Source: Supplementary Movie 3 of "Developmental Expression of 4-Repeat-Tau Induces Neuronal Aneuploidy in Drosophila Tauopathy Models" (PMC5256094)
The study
The authors express human Tau isoforms, with three or four microtubule-binding repeats (3R or 4R), in Drosophila at different life stages. They examine the adult flies, and also dividing cells in larval eye discs and brains.

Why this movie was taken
It is one of several live recordings used to follow and time cell division in brains dissected from third-instar larvae. Here the panneuronal Elav-Gal4 driver expresses human 4R-Tau (2N4R); a separate movie shows wild type. The cells followed are ganglion mother cells. Jupiter-GFP (green) reports microtubules and Histone-RFP (red) reports DNA. Single panel, inverted confocal microscope. The printed clock runs from 0.00 to 32.34 min over 99 frames, about 0.33 min (20 s) per frame. Scale bar 5 µm (yellow, lower right). Yellow arrows and an arrowhead, added by the authors, point to cells they followed; not all are present in every frame.

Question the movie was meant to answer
How do the microtubules and DNA of individual 4R-Tau-expressing cells behave during division, and how long does division take in each marked cell?

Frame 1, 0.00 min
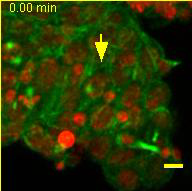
This is a living third-instar larval brain, where neuroblasts bud off smaller ganglion mother cells (GMCs), each of which normally divides once to give two neurons or glia. To divide, a GMC condenses its chromosomes, separates its centrosomes and builds a spindle that must attach, align and part the chromatids, which depends on microtubules that grow, shrink and are pulled by motors. Human 4R-Tau binds and stabilises microtubules and can compete with motors, so the movie asks whether GMCs carrying it still build working spindles, and how fast. Tau itself is unlabelled; Jupiter-GFP and Histone-RFP show only its possible consequences.

Most cells are in interphase, with dim, diffuse Histone-RFP in rounded nuclei and Jupiter-GFP spread through the cytoplasm. The arrowed cell has a broad, uncondensed-looking nucleus with one bright Jupiter focus on its edge, probably a centrosome gathering microtubules before mitosis. Other cells are further along: one has irregular condensed chromosomes with Jupiter foci nearby, probably an early spindle, and another has a dense Jupiter bundle lying between compact histone masses, as expected of a telophase central spindle. The intensely bright, smooth histone spheres are probably pyknotic nuclei of dying cells; whether Tau or dissection caused this cannot be told here.

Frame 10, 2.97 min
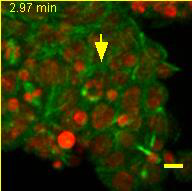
The arrowed GMC is moving through prophase. Its Histone-RFP, diffuse at the start, gathers by about 2 min into clumps around a dark centre, probably chromosomes condensing against the nuclear envelope around the nucleolus. A second Jupiter patch is clear on the nuclear rim by 2.64 min, about a quarter-turn from the first; these are probably two asters moving apart, although the second may only have entered the focal plane.

The neighbour with irregular chromosomes now has Jupiter half-spindles on both sides of a compact chromatin bar lying across the spindle, so it is probably at or near metaphase. At the left-hand limit of the field, another cell's two Jupiter foci have become a spindle running between two histone bars. Because the bars lie alongside the pole-to-pole axis, this is probably a prometaphase chromosome ring in section rather than anaphase.

The telophase bundle has shortened and thinned, consistent with midzone compaction. Spindle assembly therefore proceeds in this tissue; without wild type, its speed cannot be judged.

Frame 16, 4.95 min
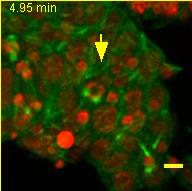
The neighbour of the arrowed GMC commits to anaphase and parts its chromatids. The bar starts to split at about 3.6 min; two masses are clearly apart by 3.96 min, roughly 8 µm apart by 4.95 min, with their separation slowing. Such near-synchronous parting normally follows cohesin cleavage. The Jupiter-marked half-spindles shorten against the outward-moving masses as these draw apart, consistent with kinetochore-fibre shortening plus spindle elongation. No lagging chromatin is visible in this plane, so 4R-Tau has not prevented this spindle from segregating its DNA. Little Jupiter remains between the masses, so a central spindle has not yet formed in this plane.

The arrowed GMC remains in prophase: its chromatin ring tightens and both Jupiter foci brighten, supporting two maturing asters, but they remain about a quarter-turn apart. The spindle at the left-hand limit of the field stays bipolar without separating its chromatin, supporting prometaphase.

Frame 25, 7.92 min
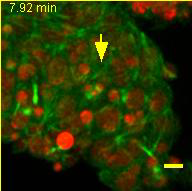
The neighbouring cell has moved from anaphase into telophase and is building microtubules between its daughters. Jupiter there is a faint, broad band at 5.28 min and a bright bundle by 6.60 min, about 2.5–3 min after its chromatids parted. It then narrows and shortens from about 7 to 5.4 µm, with a slight waist by 7.92 min. In other cells, crosslinkers and kinesins bundle antiparallel microtubules, which an ingrowing furrow then gathers. That probably happens here, but no membrane marker shows the furrow.

The arrowed GMC has probably entered prometaphase. Its chromatin ring breaks into clumps and contracts, and Jupiter enters the once-dark centre, between about 5.3 and 6.6 min, suggesting nuclear envelope breakdown and microtubule access to chromosomes. No metaphase plate has formed.

The cell at the left-hand limit of the field probably entered anaphase after 6.60 min: its spindle signal fades and one histone mass moves away along the former spindle axis from a fainter one, now about 6 µm apart, though the second lies close to the edge of view and is less certain.

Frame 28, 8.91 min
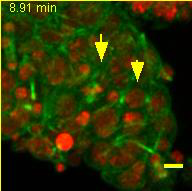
The first arrowed GMC completes a bipolar spindle and begins to line up its chromosomes. Its Histone-RFP clumps draw into an irregular bar about 5 µm long by 8.25 min, and by 8.58 min Jupiter is clear on both faces of the bar, so the poles have probably gone from a quarter-turn apart to nearly opposite. Motor pushing and kinetochore capture probably drive this, as in other fly cells. The bar is still ragged and one pole is dimmer at 8.91 min, so this is late prometaphase rather than a firm metaphase.

The newly arrowed cell is earlier, probably in prophase: its rounded nucleus keeps dim, slightly granular histone, but Jupiter foci flank opposite sides about 6.7 µm apart. Its asters therefore seem well separated before envelope breakdown, unlike those of the first cell.

The telophase bundle thins and dims, consistent with continued midzone compaction. One bright histone sphere becomes two-lobed without any spindle, suggesting pyknotic fragmentation or overlap rather than anaphase.

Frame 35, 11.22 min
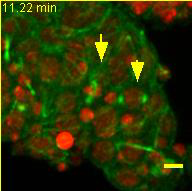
The first arrowed GMC holds its bipolar spindle, about 5.5 µm between poles by 10.89 min, but does not part its chromatids. Jupiter still lies on both faces of the histone bar and runs through its middle between two denser clumps, as expected if chromosomes surround the spindle in a ring. The cell is therefore still in late prometaphase or metaphase about 3 min after the spindle became bipolar, probably still satisfying the attachment checkpoint. Whether Tau prolongs this wait needs the wild-type timing.

The second arrowed GMC stays in prophase. Its two opposed Jupiter foci brighten, consistent with centrosomes maturing and nucleating more microtubules, while its dim, rounded nucleus still seems to exclude microtubules.

The neighbour that entered anaphase at about 3.6 min compacts its central spindle further: the bundle shortens from about 5 to 3 µm and tilts, probably becoming a midbody, although loss of focus could shorten it too. The cell at the left-hand limit of the field now bundles a thick central spindle of its own. Jupiter fills the space between its parted histone masses by 9.24 min, about 2.5 min after its probable anaphase onset, and then narrows, supporting that it divided.

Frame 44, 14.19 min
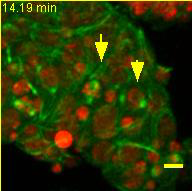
The first arrowed GMC remains stalled before anaphase, over 5 min after its spindle became bipolar. Its histone clumps now curve around the upper Jupiter patch instead of forming a clean plate, so the chromosomes are probably still incompletely aligned, though a tilted spindle could look similar. Checkpoint signalling from unattached kinetochores would explain the wait; a Tau effect remains a guess.

The second arrowed GMC progresses through prophase. Its histone becomes clumpier around a darker centre as chromosomes condense, while one Jupiter-marked aster shifts around the nuclear rim and brightens.

Two other cells are active. Near the compacted midbody, a cell with condensed chromatin shows two Jupiter foci that move from about 2.4 to 4.6 µm apart between 13.20 and 14.19 min, with chromatin between them, suggesting prometaphase spindle assembly, unless it is tilting into focus. Above it, a rounded nucleus gains opposed Jupiter foci, probably early prophase.

The bundle at the left-hand limit shortens from about 6 to 3.6 µm and thins, supporting a compacting central spindle.

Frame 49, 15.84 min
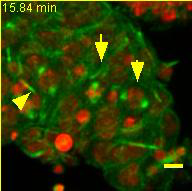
The first arrowed GMC is still reorganising its chromosomes without entering anaphase, now about 7 min after its spindle became bipolar. Its histone clumps, which curved around the upper Jupiter patch, have drawn into a lumpy band between the two poles, so congression probably continues. The poles now lie about 4.2 µm apart against 5.5 µm at 10.89 min, so the spindle is starting to shorten, unless it is tilting.

The second arrowed GMC remains in prophase. Its two Jupiter asters stay on opposite sides, roughly 6 µm apart, as compact bright foci, while the clumpy nucleus still excludes Jupiter, suggesting an intact envelope.

The new arrowhead points to a third GMC, left of the first arrowed cell: the rounded nucleus suspected of early prophase. Its weaker aster has brightened to match the opposite one, about 6 µm away, and its chromatin becomes grainier, consistent with centrosome maturation alongside condensation.

An older midbody lies just beside the arrowhead's tip. It has thinned and dimmed, so its microtubules persist and abscission is not shown. The neighbouring prometaphase cell is partly hidden by the arrowhead, leaving its stage unclear.

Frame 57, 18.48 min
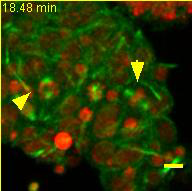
The first arrowed GMC's spindle shortens sharply, as if its two poles were collapsing together. The Jupiter-marked poles, about 4.8 µm apart at 15.51 min, are about 2.5 µm apart from 17.8 min, and the chromosome band rounds into a rosette of clumps around them. Weak outward force on the poles, inward motor pull or poor attachment could do this; a spindle tipping end-on would look similar in one plane. In other fly cells, excess human Tau blocks the kinesin-5 that holds poles apart and gives monopolar spindles (PMC4833329), so a Tau effect is plausible but not shown here.

Two other GMCs start spindle assembly. In the second arrowed cell, Histone-RFP forms an irregular bar across the line between opposed poles, probably after envelope breakdown at about 17.2–18.5 min. This is prometaphase, not yet a firm plate.

In the arrowhead-marked GMC, chromatin condenses into a ring from about 17.5 min, and its asters go from about 6 to 4 µm apart as one comes to lie over or inside the ring. The envelope may be opening, or the nucleus may be rolling. The other cells' progress argues against a tissue-wide arrest.

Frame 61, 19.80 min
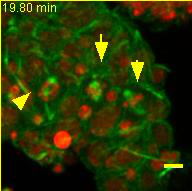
The first arrowed GMC begins to reopen its shortened spindle. Its poles, about 2.4 µm apart at 19.14 min, are about 3.6 µm apart at 19.80 min and show again at either end of a lumpy histone band, while the chromatids stay together about 11 min after the spindle first became bipolar. The shortening is therefore reversible, and unstable attachments during it would keep the checkpoint on; a spindle rocking in and out of the plane is the weaker alternative.

The second arrowed GMC moves further into prometaphase. Its poles are about 6–7 µm apart and its Histone-RFP stretches into a ragged bar across the spindle axis, with a small clump near one end, possibly an unaligned chromosome. One pole stays compact while the other spreads into a faint band, perhaps leaving focus.

In the arrowhead-marked GMC, one aster shifts roughly 1.5 µm around the chromosome ring while Jupiter occupies the ring's interior. The ring itself stays wide and intact, so either the envelope has opened without the chromosomes yet being gathered, or the second aster simply overlies the nucleus.

Near the older midbody, a compact histone mass replaces a Jupiter focus by 19.14 min. This could be one anaphase set reaching its pole, but the arrowhead hides any partner.

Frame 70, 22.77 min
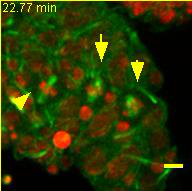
The second arrowed GMC's spindle now shortens in its turn. Its Jupiter-marked poles, about 6 µm apart at 19.80 min, are only about 3 µm apart by 22.77 min, and the elongated chromosome bar becomes a rounded cluster of clumps around them. This repeats what the first cell did, so pole collapse before anaphase is likelier than two chance tilts, though one plane cannot exclude tilting. A small separate clump persists beside it, possibly an unaligned chromosome.

The first arrowed GMC still has not parted its chromatids, about 14 min after becoming bipolar. Its poles stay close, about 3.5–4 µm apart, with a ragged chromosome band between them.

The arrowhead-marked GMC behaves differently. Its Histone-RFP ring stays open until about 21.5 min, breaks into clumps by 21.8 min and contracts to a compact bar by 22.4–22.8 min, with Jupiter half-spindles on opposite sides and poles spreading to about 6 µm. This abrupt gathering fits microtubules capturing chromosomes soon after envelope breakdown, although a ring rolling into side view would look similar.

A bright Jupiter bundle appears around the arrowhead from about 21 min, perhaps the neighbouring cell's central spindle after anaphase, but its DNA is largely hidden.

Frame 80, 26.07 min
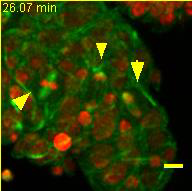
The first arrowed GMC finally parts its chromatids, so its long wait was a delay rather than a permanent arrest. Before doing so it re-extends its shortened spindle, from about 3.5 µm at 22.8 min to 5.5 µm at 24.75 min. The histone band splits by 25.08 min, and the two sets lie about 9 µm apart by 26.07 min. Anaphase therefore begins roughly 16 min after the spindle became bipolar. Restored bipolar tension, checkpoint silencing and cohesin cleavage would explain the abrupt switch.

The second arrowed GMC follows within a minute, starting from a spindle still only 3–3.6 µm long. Its rounded clumps draw into an elongated body at 25.41 min and resolve by 25.74 min into two masses about 4.4 µm apart, about 5 µm by 26.07 min. This cell took about 8 min from spindle assembly, showing marked variation among neighbouring cells.

The arrowhead-marked GMC keeps its chromosomes in a compact plate between two Jupiter half-spindles, with poles steady at about 5 µm and no collapse. It is metaphase-like and has not yet divided.

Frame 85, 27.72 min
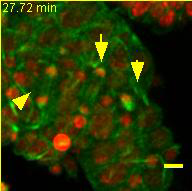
The arrowhead-marked GMC completes a rapid anaphase. Its plate is intact at 26.40 min and splits by 26.73; the chromatid sets are about 4.4 µm apart by 27.06 min and 8 µm by 27.72, separating more slowly at the end. The Jupiter-marked half-spindles shrink to caps ahead of compact masses, fitting kinetochore-fibre shortening plus spindle elongation. No lagging chromatin is visible. This cell took only 4–5 min from the contraction of its chromosome ring to anaphase, or up to 9 min if its envelope opened when the aster first overlay the ring, against about 19 min in the first arrowed cell, so a shared 4R-Tau background does not impose a uniform delay.

The first arrowed GMC keeps its chromatid sets apart, now 10–11 µm, partly through tissue drift. Faint Jupiter streaks between them may be a sparse central spindle.

The second arrowed GMC proceeds into telophase. One chromatid set stays bright while the other fades after 26.07 min, probably leaving focus, so equal segregation cannot be checked. A compact Jupiter bundle builds beside the visible set, on the side where its partner moved, by 27.72 min, as expected of a forming central spindle.

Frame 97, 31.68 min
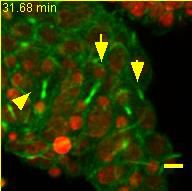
All three marked GMCs are now in telophase, gathering microtubules between their daughters into central spindles. In the arrowhead-marked cell, a faint, broad Jupiter haze at 28.38 min becomes a bright bundle by 29.04, about 2.3 min after anaphase onset. It thins and shortens from about 6.5 to 4.5 µm between 29.70 and 31.68, developing a waist and a dim midpoint from 30.36. The furrow is probably squeezing the bundle toward a midbody; the gap may be dense antiparallel overlap that excludes Jupiter.

The first arrowed GMC builds its bundle at nearly the same clock time, 28.4–29.0 min, which is 3.5–4 min after its own anaphase. Its spindle shortening and long wait therefore did not prevent midzone assembly, though it was slower to appear.

In the second arrowed GMC, the Jupiter patch becomes a narrow bundle, shorter than in the other two cells, and shrinks further. Its clear daughter nucleus enlarges and dims, consistent with chromatin decondensing; the other daughter cannot be identified with confidence. Abscission is not shown in any of these cells.

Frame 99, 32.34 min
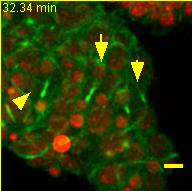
The first arrowed GMC rapidly gathers its central spindle toward a midbody. Its Jupiter bundle shortens from about 7 to 4.6 µm in 40 s and narrows, while the two small histone nuclei stay nearly 10 µm apart. The microtubules are therefore compacting between stationary daughters, probably as the furrow closes, though some of the bundle may also be leaving focus.

The arrowhead-marked GMC holds its bundle at about 4.7 µm and merely tilts it, so its compaction has slowed. Jupiter fans out beyond its lower daughter nucleus, perhaps microtubules regrowing from the centrosome for interphase. The narrow bundle of the second arrowed cell thins and dims further.

Recording ends before abscission in any of these cells. The 4R-Tau-expressing GMCs followed completed anaphase and built midzones, but took roughly 4–19 min from probable envelope breakdown to anaphase. The main variation was therefore before chromatid separation, and the two marked cells whose spindles shortened were the slower ones, clearly so only for the first; attributing this to Tau requires wild-type timings.

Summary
Ganglion mother cells in this larval brain condense chromosomes, use microtubules to capture them, part the chromatids, then gather a central spindle between the daughters. Two of the three marked cells first shorten their spindles sharply. Tau is unlabelled; Jupiter and histone show only its possible effects.

The first arrowed cell is in prophase at 0 min, probably loses its envelope at 5.3–6.6 min and is bipolar by 8.6 min. Its poles close from about 5.5 µm (10.89 min) to 2.5 µm (17.8–19.1 min), its chromosomes rounding into a rosette, then reopen to 5.5 µm before anaphase at about 25 min. The second arrowed cell loses its envelope at about 17.2–18.5 min; its poles close from 6–7 to 3 µm by 22.77 min, and anaphase follows at 25.4–25.7 min. The arrowhead-marked cell, left of the first, gathers its chromosome ring at 21.8–22.4 min, holds a steady 5–6 µm spindle and splits its plate at 26.4–26.7 min. Two unmarked cells divide earlier, at about 3.6 min and probably about 7 min. All form central spindles, and no lagging chromatin is visible where the sets are clear.

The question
The movie largely answers this. Chromatids part and midzones form despite 4R-Tau (26.07 and 31.68 min), but two of three marked spindles collapse before anaphase (18.48 and 22.77 min). One plane cannot exclude tilting, but both cells show it, and in the paper's centrosome-labelled Tau movie both centrosomes can be seen closing together inside the chromosome cluster. In the one wild-type cell I measured, the poles stay about 3.5–4 µm apart until anaphase, about 7 min after its chromosomes gather. Probable envelope breakdown to anaphase takes about 19, 7–8 and 4–9 min in the first, second and third cells. From early prophase with two asters to a compacted central spindle, they take about 30, 21 and 16–17 min, close to the 30, 20 and 17 min in the movie's legend. Abscission is not seen. The legend also reports hypercondensed chromosomes in the first two cells; I see rounded clumps but cannot measure hypercondensation here. One control cell cannot settle how far Tau slows division.

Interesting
1. Excess human Tau inhibits the fly kinesin-5 Klp61F and causes monopolar spindles in wing discs, and monopolar spindles in larval neuroblasts too (PMC4833329). Failing outward force could explain poles that separate, fall together and reopen. Confidence is moderate for collapse, low for the cause. Track both centrosomes in 3D, with and without extra Klp61F.

2. The slow cell entered prometaphase with asters about a quarter-turn apart, but the second cell collapsed despite opposed asters, so late centrosome separation alone cannot explain collapse. It may still lengthen the delay. Confidence is low with three cells. Compare pole angle at envelope breakdown with anaphase timing, and follow Mad2 or BubR1 at kinetochores.

3. Bright midzone bundles appeared about 2–4 min after anaphase onset, latest in the cell that waited longest. Mitotic exit is therefore much less variable than the wait before it. Confidence is moderate. Time Feo (the fly PRC1) and a myosin II reporter in many cells of both genotypes.

4. One bright, smooth histone sphere, probably a pyknotic nucleus, persists throughout without obvious clearance. It could mean slow engulfment or culture damage. Confidence is moderate that the cell is dying, low on the cause. Stain for cleaved Dcp-1 and glial membranes in freshly fixed Tau and wild-type brains.

